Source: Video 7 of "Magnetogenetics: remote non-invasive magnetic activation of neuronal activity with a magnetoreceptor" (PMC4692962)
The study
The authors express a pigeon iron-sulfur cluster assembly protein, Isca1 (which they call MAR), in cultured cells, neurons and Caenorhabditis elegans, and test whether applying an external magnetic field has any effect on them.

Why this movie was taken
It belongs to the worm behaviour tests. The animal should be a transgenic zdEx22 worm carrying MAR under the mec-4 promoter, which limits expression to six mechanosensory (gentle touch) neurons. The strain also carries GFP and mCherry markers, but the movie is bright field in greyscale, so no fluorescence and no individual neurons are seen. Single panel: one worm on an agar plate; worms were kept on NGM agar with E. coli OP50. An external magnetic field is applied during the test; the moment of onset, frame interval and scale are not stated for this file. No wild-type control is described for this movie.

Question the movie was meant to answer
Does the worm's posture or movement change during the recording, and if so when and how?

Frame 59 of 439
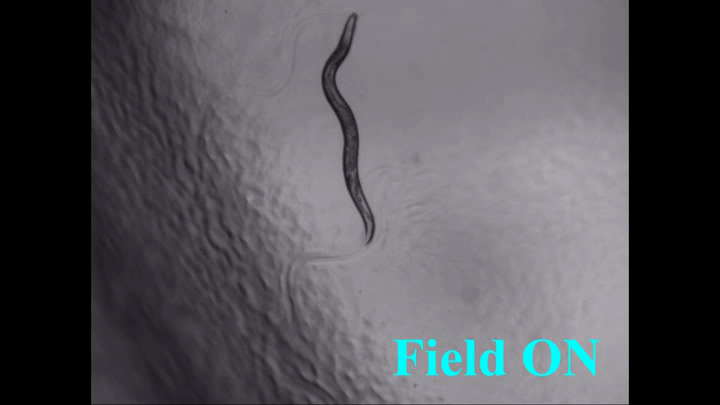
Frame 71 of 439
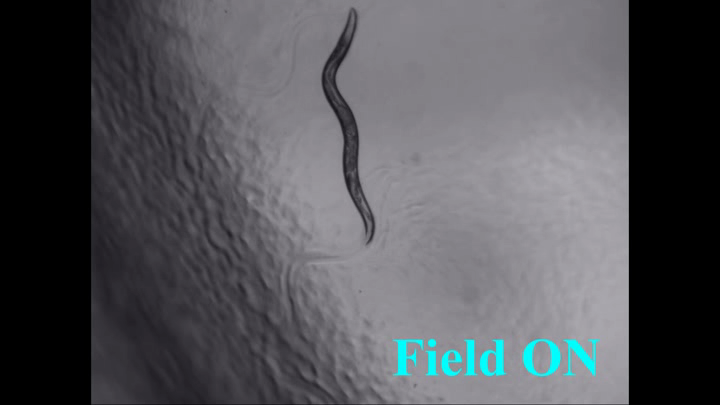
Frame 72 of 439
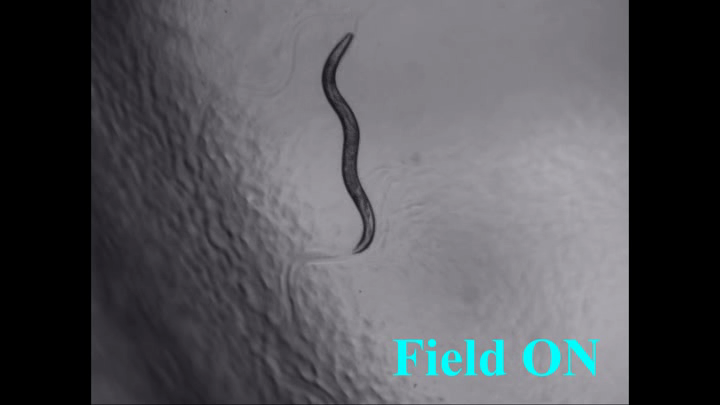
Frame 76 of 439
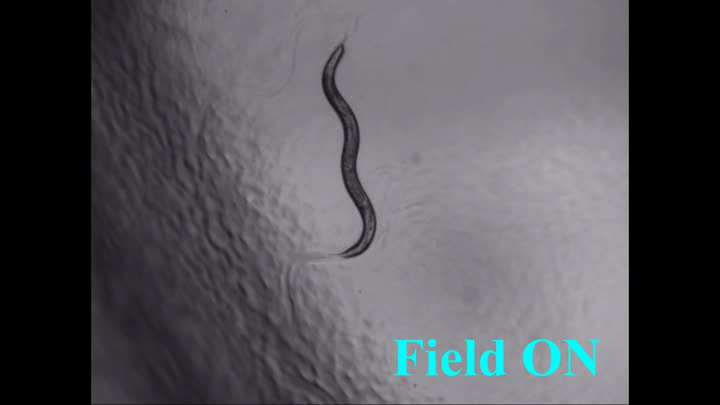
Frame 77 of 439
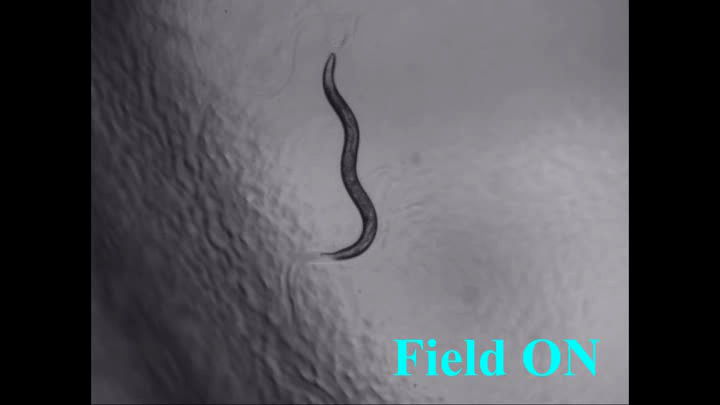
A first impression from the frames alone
Two sustained reversals begin at closely matched delays after the two field onsets. Seen: after the label appears at 59 the trunk holds still, then clear backing is present at 72. After the label returns at 337 the worm again holds still and is backing by about 347-351. Retreats reach roughly half and two fifths of a body length, far larger than any backing with no field marked. Known: ALM/AVM input drives reversal through AVA. Inference: the repeated delay suggests a response coupled to the field, but it does not identify MAR or the touch neurons as the cause. One worm, two onsets and uncertain timing leave chance and other magnet-linked cues open.

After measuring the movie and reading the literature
Worm backs up after both marked field onsets
In this film one worm starts crawling backwards 11 to 13 video frames after each of two "Field ON" labels (2 of 2, one worm), which is the response the paper claims, but the film has no control, so it cannot show that the magnetic field or the added protein caused it.

No control for this behaviour exists in the files: no wild-type worm, no sham magnet, no timestamps. The only comparable film, Video 8, does not clearly repeat it: its worm drifts back about 0.2 body length after the label, without a distinct start. So the cause is untested, and what follows concerns one worm and two onsets.

That worm does what the first reader said. It is nearly still when the "Field ON" label appears at frame 59, and at frame 72 its body slides backwards along its own track. It retreats 71 px by frame 86, pauses, and reaches 139 px, 0.60 of its length, by frame 163. The label goes off at 177. When it returns at 337 the trunk stays still to 347, steps back at 348 and retreats 103 px, 0.45 of its length, by 386. The delays are 13 and 11 frames. Without the label the worm never backs more than 26 px, 0.11 of its length.

Several measurements weaken a tight link. The first retreat is a fast bout, a pause and later steps, not one sustained run. In both trials the worm moves forward again before the label goes off. As much backing in a single 16-frame window occurs in 14-20% of all windows; only the pair is uncommon, 0.2 to 3.4% of random pairs depending on window. The first step is the largest in the film and follows three near-identical frames, so dropped frames may blur that delay, though the background shows no splice.

I put a response linked to the marked onset at about 50%, most of it non-magnetic cues, and spontaneous reversal with clip choice at about 45%. Field through MAR gets 8%: driving touch neurons does produce reversals, but independent tests found no cellular response to this protein, and the wild-type worm control is one sentence without numbers.

The paper reports this withdrawal, cites this movie and draws a retreat in Fig. 5e, so the result is not new. The passages read give no worm withdrawal delay. Hand-digitised outlines from Fig. 5e best match frames 363-365, 366-374 and 378-380 of the second retreat, while the label frame fits poorly (0.65 against 0.83). If that match holds, the figure's "0 s" lies after backing began. It is uncertain: frames 287-288 fit the white outline almost as well (0.81) and the implied time steps are unequal. The delay is about 0.5 s at an assumed 25 frames/s, or 4-5 s on the figure's clock. Blinded, sham-controlled, timestamped onsets would settle it.

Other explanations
1. Spontaneous reversals plus choice of a good clip (about 45%). For: one example film out of more than 100 trials (22 animals, more than five tests each, inference); worms reverse on their own (established knowledge); no clear repeat in Video 8; fraction reacting falls to about 0.55 by trial 5. Against: backing without the label is at most 0.11 body length here, although only 246 frames are unlabelled.
2. Non-magnetic cue tied to switching on (about 37%). For: in the passages read there is no sham magnet or blinding and the worm-test magnet is not described; worms can detect temperature changes under 0.1 C, as cited in a check. Against: wild-type worms are said not to respond; the authors say static fields give negligible heat, speaking of the cell experiments; no cue is visible.
3. Field acting on MAR in touch neurons (about 8%). For: stimulating head and tail touch neurons together gives reversals. Against: checks as above; no neuron is seen in this movie.
4. Field by another route, such as a native magnetic sense (about 5%). Against: a blinded study found no magnetic sense in C. elegans.
5. Labels placed by hand after the event (about 5%). Not testable from the file.
Clock: unknown. At an assumed 25 frames/s the delay is about 0.5 s; if Fig. 5e's 6 s spans frames 364-379 it is about 4-5 s.

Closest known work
Nearest: PMC4692962 (source, opened): same strain, same claim and this very movie. All that is left as new is the frame-level delay (11-13 frames, 2 of 2 onsets in one worm) and the possible offset of Fig. 5e. PMC5352684 (opened by passages): same protein, cultured cells and neurons, no response to the field; no worm test in the passages read; it remarks on the source's long neuron delay, up to 20 s. PMC6240619 (opened by passages): authors' reply, denies heating. PMC5470037 (opened by passages): calls the ISCA1 results improbable. PMC5898909 (opened by passages): blinded test of native magnetic behaviour in C. elegans, none found, warns about coil heat; no MAR. PMC8827482 (opened by passages): light stimulation of touch neurons at the head, or head and tail, gives reversals; light, not magnet. PMC5016093 (opened, searched for Isca, Long and elegans, no match; abstract seen): physical limits argument. PMC9985618 (abstract in search only): worm not a robust model for the magnetic sense.

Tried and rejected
Splice at frame 72: no unusual background step, so not shown; dropped frames remain possible. Head-tip and centroid tracking shows the same retreats but mixes head swings with travel, so midline matching was used; a six-frame-lag version agrees to within about 11 px at the listed frames except frame 71, where interpolation blurs the step. Fig. 5e landmark match was ambiguous and scale-dependent; replaced by whole-outline overlap, which still has second-best matches. Video 8 tracking failed once, then ran with 5 frames dropped and a 95th-percentile fit error of 2.5 px: largest backing anywhere under its label 77 px (0.28 body length) and largest forward run 79 px; before and after the label 27 and 26 px backing. Video 6 tracking is clipped at the lower edge, so no latency is claimed from it. Not possible here: wild type, sham, randomised onsets, true frame times.

